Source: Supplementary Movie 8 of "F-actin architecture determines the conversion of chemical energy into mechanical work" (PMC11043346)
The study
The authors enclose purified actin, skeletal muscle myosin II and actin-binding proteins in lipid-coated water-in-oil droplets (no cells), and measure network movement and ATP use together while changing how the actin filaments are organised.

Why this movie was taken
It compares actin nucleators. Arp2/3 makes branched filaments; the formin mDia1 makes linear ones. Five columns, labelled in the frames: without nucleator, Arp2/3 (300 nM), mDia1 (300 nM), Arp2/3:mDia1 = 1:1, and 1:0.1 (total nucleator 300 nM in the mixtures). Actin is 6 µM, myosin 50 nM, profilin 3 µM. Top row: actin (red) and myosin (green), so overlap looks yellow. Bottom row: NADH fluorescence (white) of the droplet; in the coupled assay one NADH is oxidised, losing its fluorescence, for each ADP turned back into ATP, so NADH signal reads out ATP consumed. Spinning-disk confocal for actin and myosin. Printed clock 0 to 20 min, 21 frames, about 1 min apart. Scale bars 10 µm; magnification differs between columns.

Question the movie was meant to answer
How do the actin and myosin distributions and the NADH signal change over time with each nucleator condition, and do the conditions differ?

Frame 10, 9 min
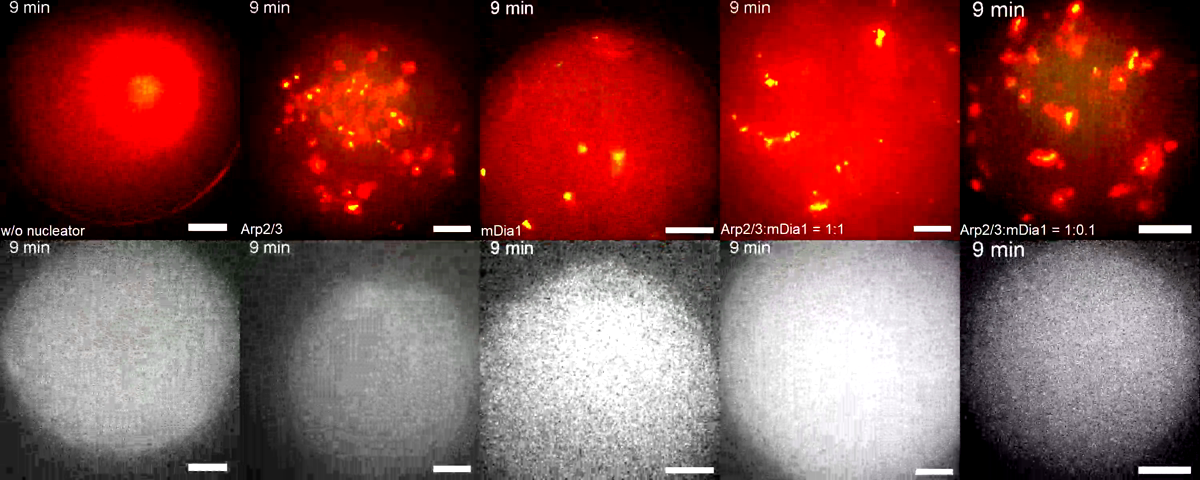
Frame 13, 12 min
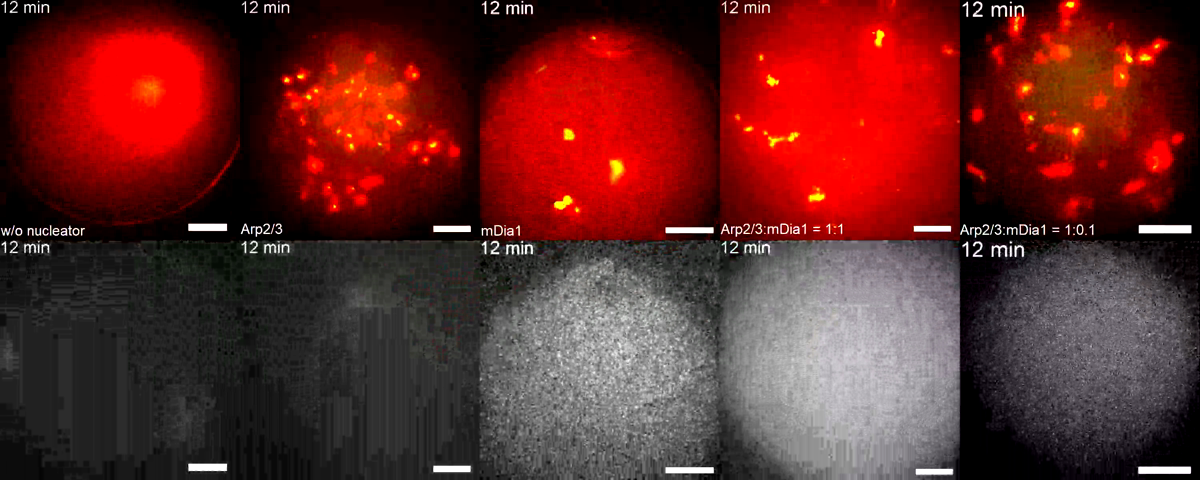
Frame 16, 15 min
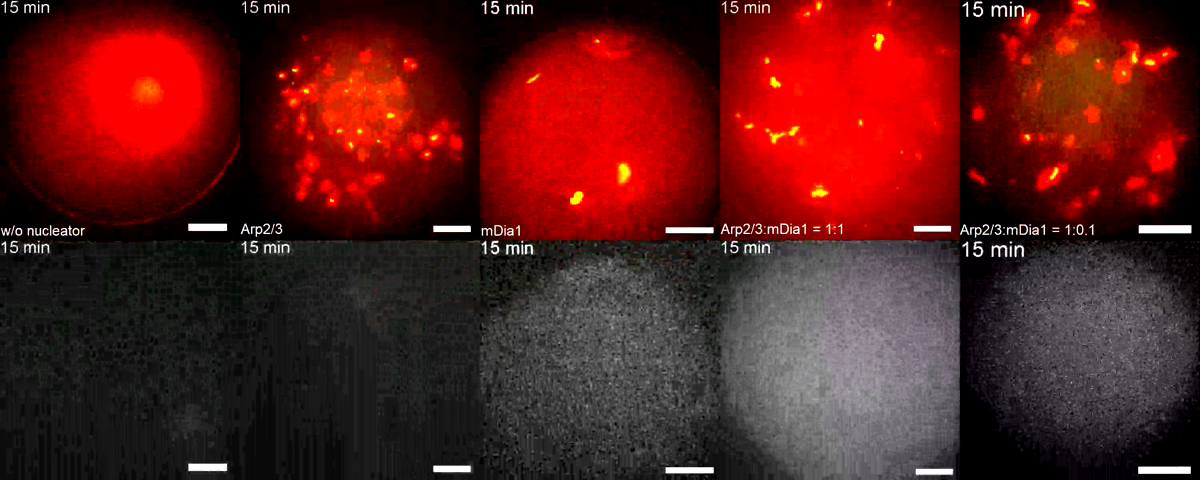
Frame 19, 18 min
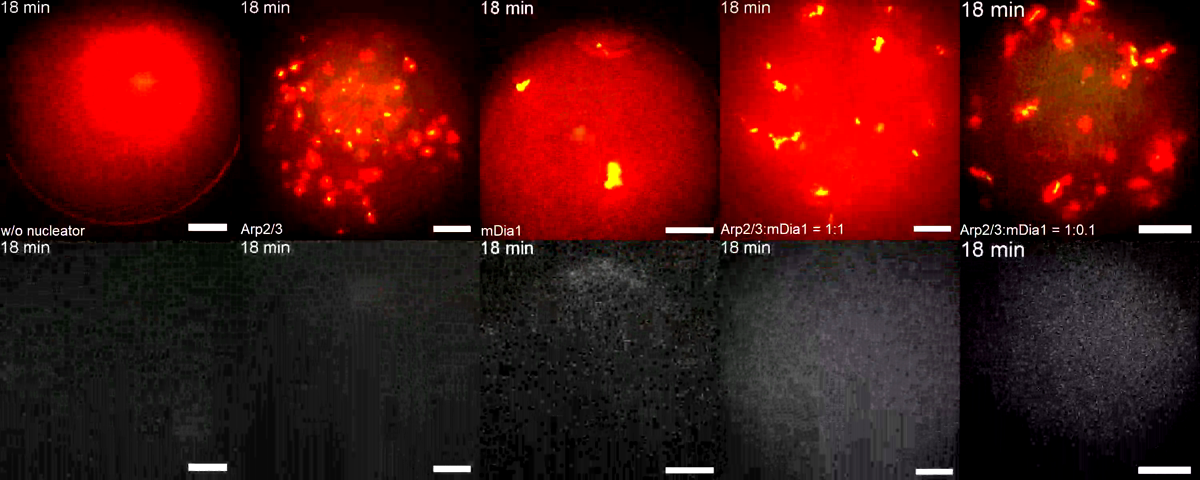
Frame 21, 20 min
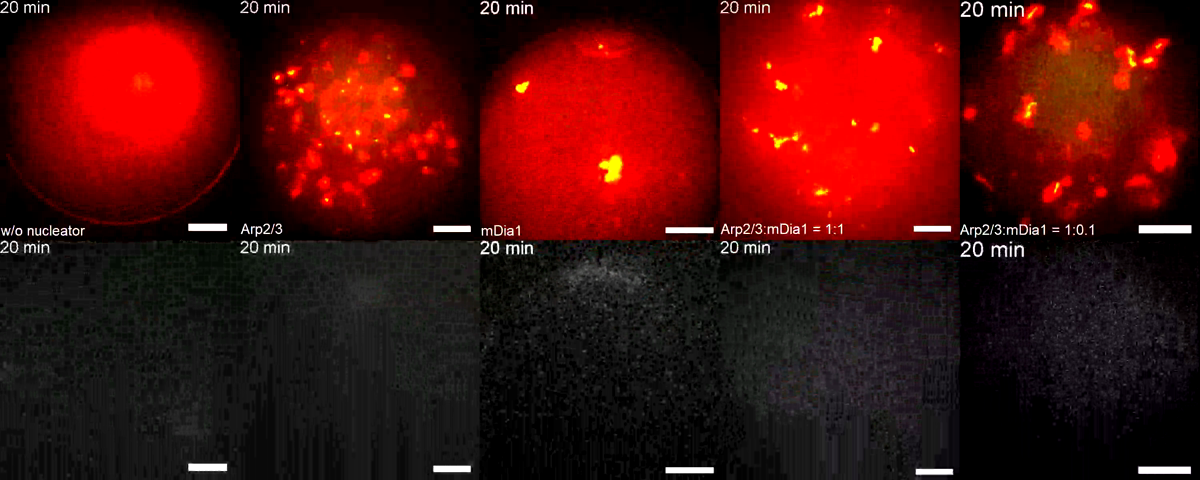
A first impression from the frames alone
The largest myosin jump and merger in mDia1 come late, as NADH approaches background. Seen: the large foci stay apart for many minutes, then the lower one covers about 7 µm between 15 and 16 min and fuses by 17 min. An edge focus fuses in the same window, and another lobe is added at 19-20 min. NADH is by then dark grey to near background. One would naively expect movement to fade as fuel falls. Established: lower ATP keeps myosin heads bound longer, and in other actomyosin gels this raises effective crosslinking and can trigger contraction. Inference: falling ATP or rising ADP may strengthen links between foci. Alternatives are slow build-up of tension, a tether breaking, or simple growth of foci until they touch. NADH loss marks depletion of the readout, not necessarily of ATP.

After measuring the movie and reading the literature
Late myosin clump merger is ordinary coarsening
In one of two formin droplets, two myosin clumps really do jump together and fuse late, as the NADH fuel readout fades, but the other droplet does the same kind of jump and fusion early with bright NADH and none late, and the recipe should still hold millimolar ATP.

Where the formin mDia1 makes linear filaments, skeletal myosin gathers actin into small foci. The first reader saw the biggest jump and fusion in Movie 8 come late, with NADH nearly gone, and suggested that falling ATP or rising ADP strengthens links between foci. That cause cannot be tested directly here: no fuel was varied with mDia1, ATP was not measured, and frames are a minute apart. The one replicate came out against it.

The event is real. The lower focus moves 6.6-6.9 µm between 15 and 16 min and is fused by 17 min at every threshold, while the droplet edge stays within a pixel. It is the largest clean step in that droplet, and fusions there are skewed late: of six clear ones, three follow 15 min and five follow 11 min. Some of the late activity is motion through the optical section: total focus area at 16 min exceeds its parents, and a focus that vanished at 14 min reappears dim at 18 min and probably supplies the last lobe.

But late timing occurs in 1 of 2 mDia1 droplets. In Movie 9, one focus moves 4.6 µm at 2-3 min and is fused with its partner by 4 min; two foci 6.8 µm apart at 7 min are joined at 8 min; the largest merger is at 10-11 min. NADH is bright throughout these. After 14 min nothing there moves more than 1.3 µm per minute. So jump-and-fuse does not need depleted NADH. Without myosin, one mDia1 droplet shows no compact foci.

The recipe also argues against fuel loss. It holds 5 mM ATP, 1 mM phosphoenolpyruvate and about 0.5 mM NADH. Spending all NADH-equivalents corresponds to about a tenth of the ATP, and about half the phosphoenolpyruvate should remain (inference). A reviewer drew the same distinction, and the authors state that ATP stays constant until NADH is consumed. At 15-16 min NADH is still falling. Fivefold lower ATP does not raise mean contraction power (Supplementary Fig. 7, no mDia1).

The source says mDia1 clusters 'eventually merge'; Fig. 3c shows this very droplet, to 10 min. The supplementary figures opened plot no merger timing. The group earlier described mDia1 asters that 'slowly merge in time', and runs between stalls are published for fascin gels. Best reading: ordinary intermittent coarsening whose timing differs between droplets. Whether a tether snapped in this one is untested.

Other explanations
1. Falling ATP / rising ADP triggers the merger. Probability 0.03. FOR: coincidence in 1 of 2 droplets; authors note low ATP may raise transient crosslinking. AGAINST: 5 mM ATP, 1 mM PEP, 0.46-0.5 mM NADH: consuming all NADH-equivalents would cut ATP only about 10% even unregenerated, and about half the PEP should remain, since pyruvate kinase does not need NADH (inference, ATP/ADP not measured). Authors say ATP is constant until all NADH is consumed. At 1 mM ATP mean power is no higher than at 5 mM and declines with time (Supp. Fig. 7C, n=20 and 29 droplets, no mDia1).
2. Tether break or slow tension build-up as the local cause of this step. Compatible with the best explanation; about 0.3 within it; not testable at 1 frame/min.
3. Stage or focus drift for the main jump. 0.03: edge stable within 1 px against a 32 px move. Z-entry does probably explain the 19 min lobe and one edge object.
4. Identity swap, another focus arriving as the lower one leaves. 0.07: the 16 min object is smaller (3.1 versus 4.9 µm² at threshold 150), and foci do leave and enter the plane.

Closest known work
Nearest: PMC11043346, the source (opened): same movie, small mDia1 clusters 'eventually merge'; left unreported is only the timing in this droplet, which Movie 9 does not repeat.
PMC9669029 (opened, passages): same group, mDia1 asters 'slowly merge in time' with tensed bundles between them; 2D bilayer, no NADH readout.
PMC3162599 (opened, passages): actin/fascin/myosin structures alternate runs and stalls, fastest at intermediate ATP (up to about 0.1 mM); fascin present and ATP far below that expected here.
PMC3388086 (search hit, not opened). Soares e Silva 2011, multistage coarsening: seen only as a reference in PMC9669029.

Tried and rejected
Drift for the main jump: rejected. Repeated frames: every frame pair differs. Late rise in linked step size: not found, though the linker detects the known jump; weak because of mislinks, e.g. Movie 8 7.7 µm at 1-2 min, 6.2 µm at 8-9 min, 4.9 µm at 18-19 min (z-entry), Movie 9 5.9 µm at 3-4 min. My earlier claim of 3-5 min fusions in Movie 8: withdrawn. Late repeat in Movie 9: none. 1:1 columns: largest in-plane area nearly constant late, no late jump-like growth.

